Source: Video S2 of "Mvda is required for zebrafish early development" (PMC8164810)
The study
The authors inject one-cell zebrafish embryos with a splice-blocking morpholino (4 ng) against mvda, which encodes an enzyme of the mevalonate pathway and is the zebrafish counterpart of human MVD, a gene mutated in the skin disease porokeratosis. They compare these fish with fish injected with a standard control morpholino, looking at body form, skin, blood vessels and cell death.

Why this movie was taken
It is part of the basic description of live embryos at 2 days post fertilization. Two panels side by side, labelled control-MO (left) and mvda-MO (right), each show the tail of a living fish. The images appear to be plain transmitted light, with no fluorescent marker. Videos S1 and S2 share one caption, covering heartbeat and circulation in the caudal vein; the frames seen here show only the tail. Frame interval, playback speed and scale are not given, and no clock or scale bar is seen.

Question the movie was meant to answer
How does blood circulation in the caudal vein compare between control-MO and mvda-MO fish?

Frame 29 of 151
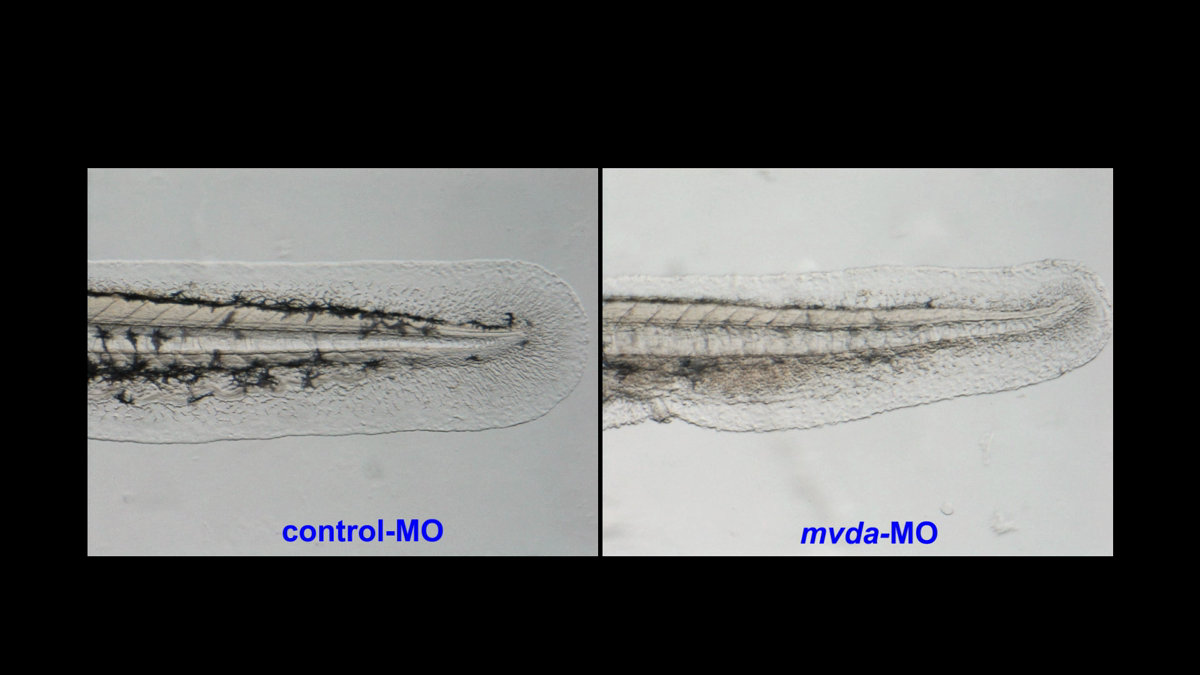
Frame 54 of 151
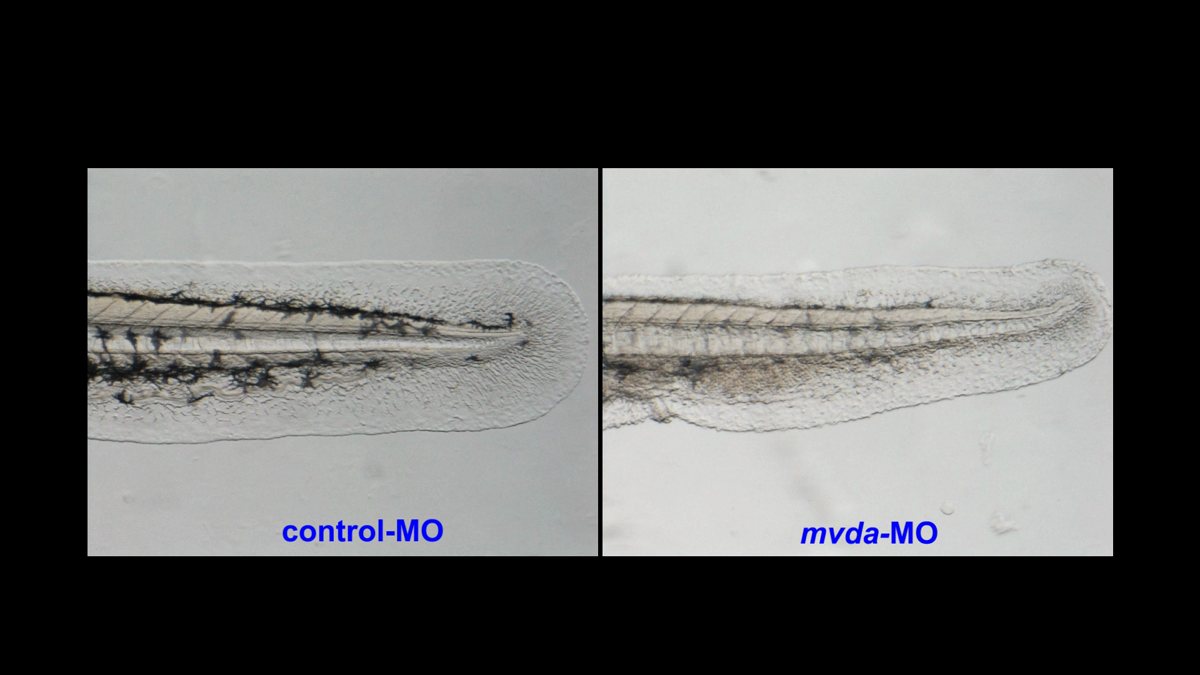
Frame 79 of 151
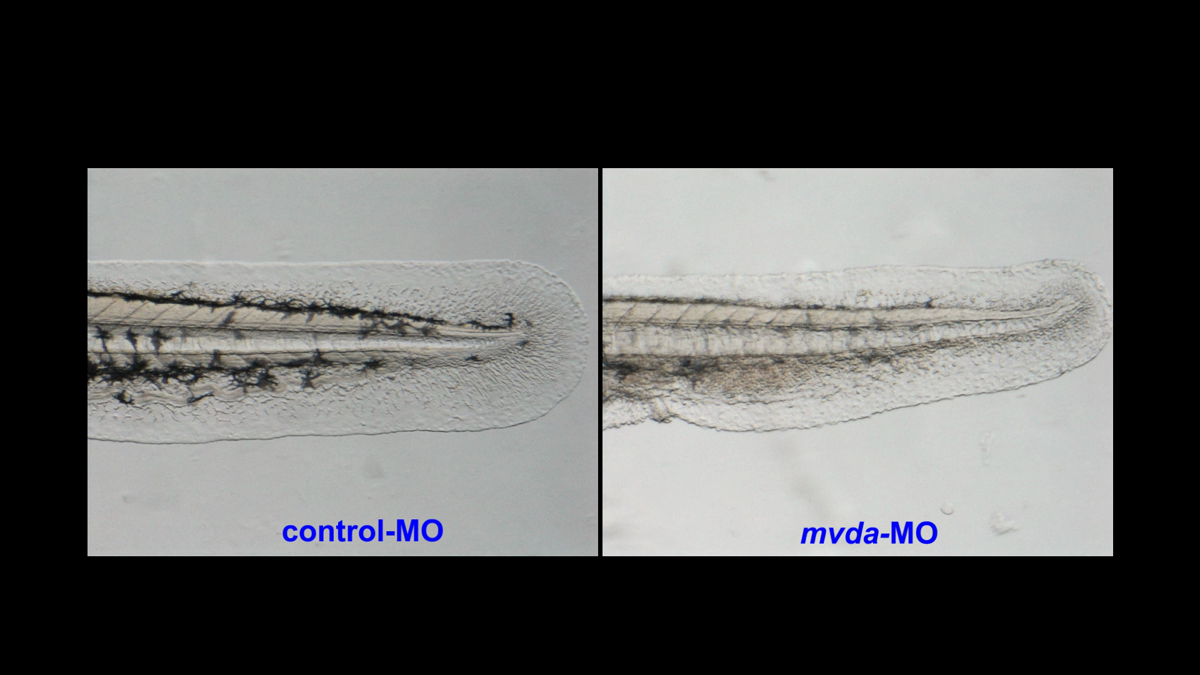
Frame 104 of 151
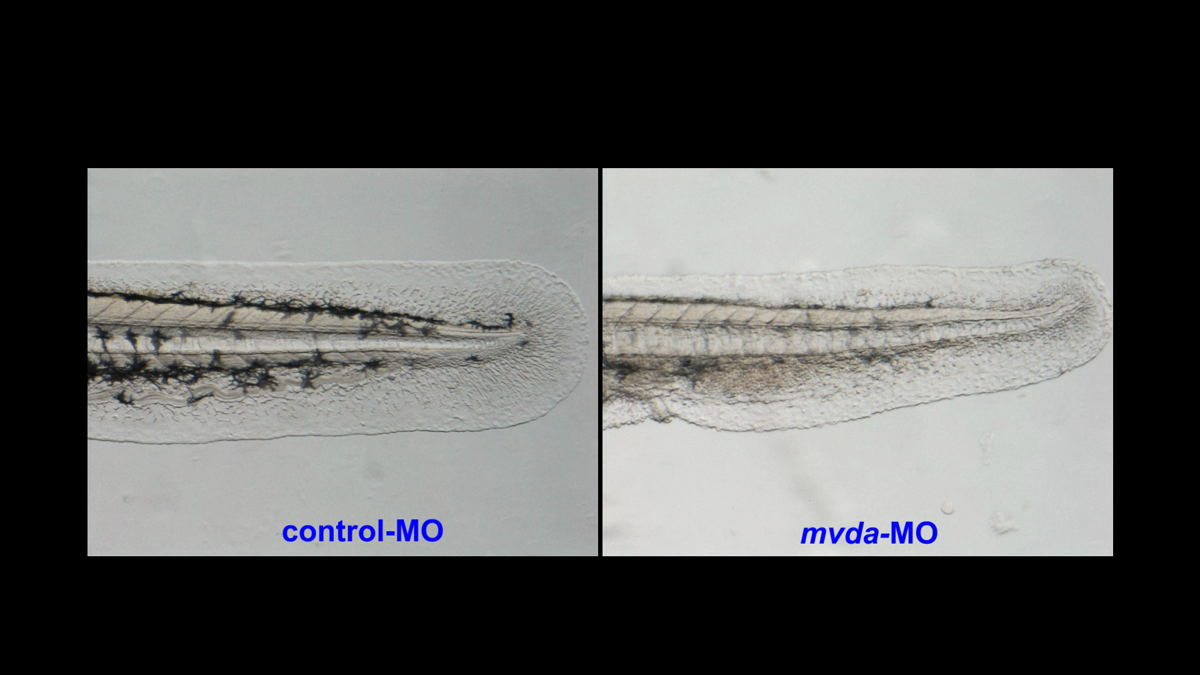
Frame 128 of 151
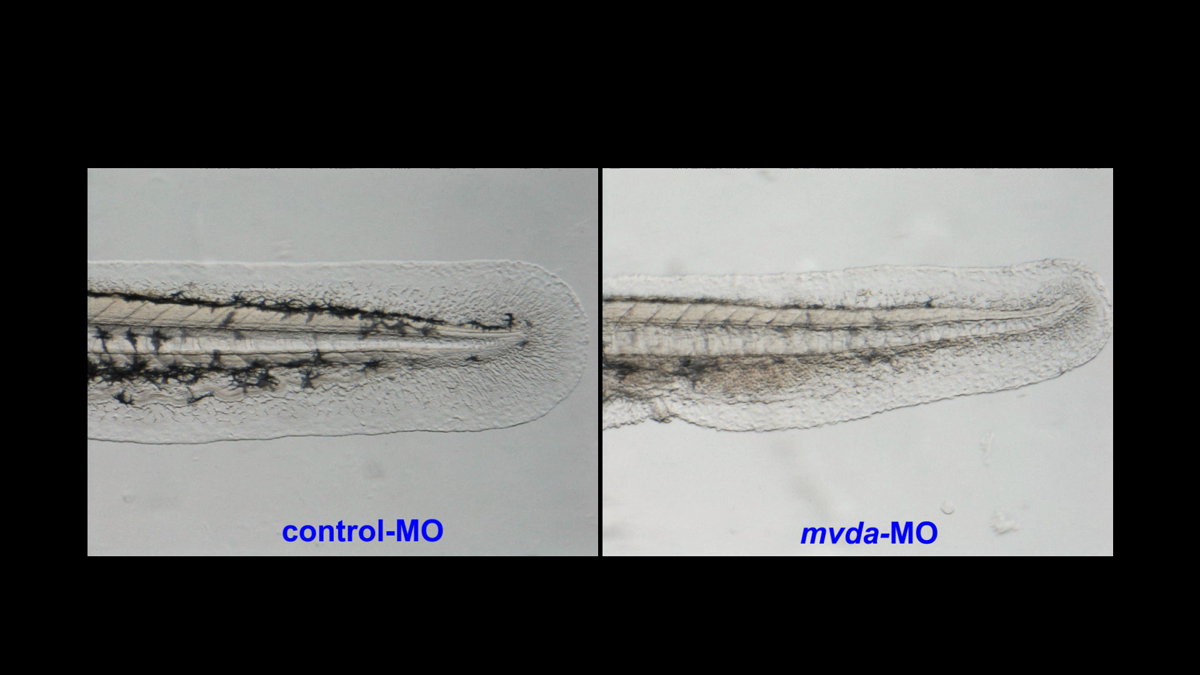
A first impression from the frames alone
Standing, probably haemoglobin-bearing pool in a tail with no visible arterial supply. The frames show a brownish, coarse-grained patch that keeps its extent and texture throughout, with no turnover in the arterial, venous or intersegmental positions. The control turns over cells in all three under similar optics. A venous block alone might still leave some to-and-fro motion in the artery, and none is detected here. If the patch is erythrocytes (inference), blood cells formed and reached or arose in the tail, and then the whole circuit stopped before recording. According to the earlier summary, the companion Video S1 shows a beating but pale heart, which would make this a heart running nearly empty of red cells rather than a stopped pump. That pairing is more specific than 'reduced circulation'.

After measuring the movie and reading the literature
Stalled tail blood pool despite a beating heart
In the one filmed fish with reduced Mvda enzyme, no cell flow can be seen in the tail and a brown patch, which the authors already call accumulated blood, stays in place, while a companion movie shows a Mvda-reduced fish, probably the same one, whose heart beats but looks pale.

What is missing comes first. No blood-cell marker, early recording, plasma tracer, rescue or tp53 control exists for this fish, and each panel shows one animal. Cause is therefore untested.

Blood in a two-day zebrafish runs out along the tail artery and returns through the caudal vein plexus. In the one mvda-MO tail filmed, no cell flow is visible. After removing duplicate frames and registering each panel, the control artery and vein flicker at 3.9 and 5.8 grey levels; the morphant artery and patch sit at 0.55 and 0.61, like its own notochord and muscle. Kymographs agree. One tenth of the control vein signal, or a 0.05-pixel to-and-fro of the patch, would have stood out. The footage is live.

One part of the first reading needs correcting: the patch does not hold perfectly still. Its fine texture changes two to three times more than neighbouring tissue. Focus, shift and scale explain 5% of this, and the change grows with time. Loose cells rearranging slowly would fit, without a heart rhythm, but motile tissue cells would too.

The companion movie, also one morphant, shows a beating, pale heart. Its head and trunk show no pixels above a threshold that nearly a tenth of control pixels pass; a small strip at the yolk front moves, probably with the heart. Fig. 1E suggests both movies show the same fish, judged by eye.

What the patch contains is less secure. Its tint resembles muscle in the same fish, so colour does not identify haemoglobin. Position and the paper's own reading are the better evidence: Fig. 1F circles it as blood accumulation in the caudal vein, in what appears to be this tail. Fig. 4, in other morphants, shows few plexus loops and incomplete intersegmental vessels.

I favour red cells held in a malformed venous plexus (about 65%). A weak pump as first cause (20%) gains some support from later heart cell death. Clotting and non-blood tissue are less likely. 'The whole circuit stopped' overreaches: flow may never have begun, and plasma without cells would be invisible.

Most of this is published. The paper reports the pool and abnormal heartbeat and circulation; it does not, in the passages read, measure flow or discuss the pale beating heart. The pairing is known: slc39a5-deficient fish have pale hearts of unchanged rate and red cells trapped in the same plexus. What remains new is a different gene and a measured limit on cell movement in one fish.

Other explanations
1. Weak pump first, blood settling in the tail (about 20% as main cause). For: oedema, stretched heart, no head or trunk flow; heart cell death at 4 dpf, though later than the movie. Against: plexus and intersegmental defects in Fig. 4, whose order relative to flow is unknown; gata4 work reports that other morphants with poor hearts form a normal plexus.
2. Red-cell aggregation or clotting as in smarca5 mutants (about 7%). For: same site and age. Against: no single clump resolved; slow internal change weakly argues against a rigid clot.
3. Patch is not blood: expanded haematopoietic or mesenchymal tissue (about 8%). For: colour not diagnostic; slow change could also be motile tissue cells. Against: position and authors' reading.
4. Frozen footage or insensitive imaging: rejected. Focus drift as source of the slow change: 5% explained.
Morpholino toxicity or off-target effect could underlie 1-3 and the main reading.

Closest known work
PMC8164810 (source, opened): same patch reported as blood accumulation; no flow measurement.
PMC7653363 (opened; nearest): slc39a5 morphants and knockouts have pale hearts with unchanged heart rate, red cells pooled in the caudal plexus, fewer loops, with haem stain and globin reporter. Differs: another gene, reduced rather than undetectable flow, intersegmental vessels relatively normal. Left as new here: only the gene, and a measured bound on cell movement in one fish.
PMC3463525 (opened): gata4 morphants, beating heart without blood flow by 4 dpf, poor caudal plexus; erythroid cells reduced.
PMC8564058 (opened): atxb mutants, slow venous flow not reaching the tail, comparable heart rate; cites Choi et al. 2011 (not opened) for HMG-CoA reductase and geranylgeranylation in this plexus.
PMC8594921 (opened): smarca5 mutants, red-cell clots in the plexus at 2 dpf, while blood flow persists.
PMC3917247 (opened): etv7/lss, cholesterol branch needed for haemoglobinised red cells, circulation defect ruled out by the authors.
PMC12143999 (opened): another mvda morpholino, heart regeneration; no tail pool in passages read.

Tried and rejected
Repeated or frozen mvda-MO footage (duplicates occur in both panels; real noise and drift). Hidden pulsation in artery or patch (patch peak ratios are 5-8 and the arterial strip's 5.5-16, inside the 5-18 range of muscle, notochord and fin; the left patch reaches 26 but at the lowest frequency tested, i.e. slow drift). Colour as haemoglobin evidence (failed). Focus drift as source of patch change (rejected). First S1 regional numbers were discarded because regions ran past the panel edge; re-measured in a check. Heart rates not reported: frame interval unknown and the beat spans only 2-4 unique frames. Four literature searches for zebrafish mevalonate or statin vascular papers found no direct open match.

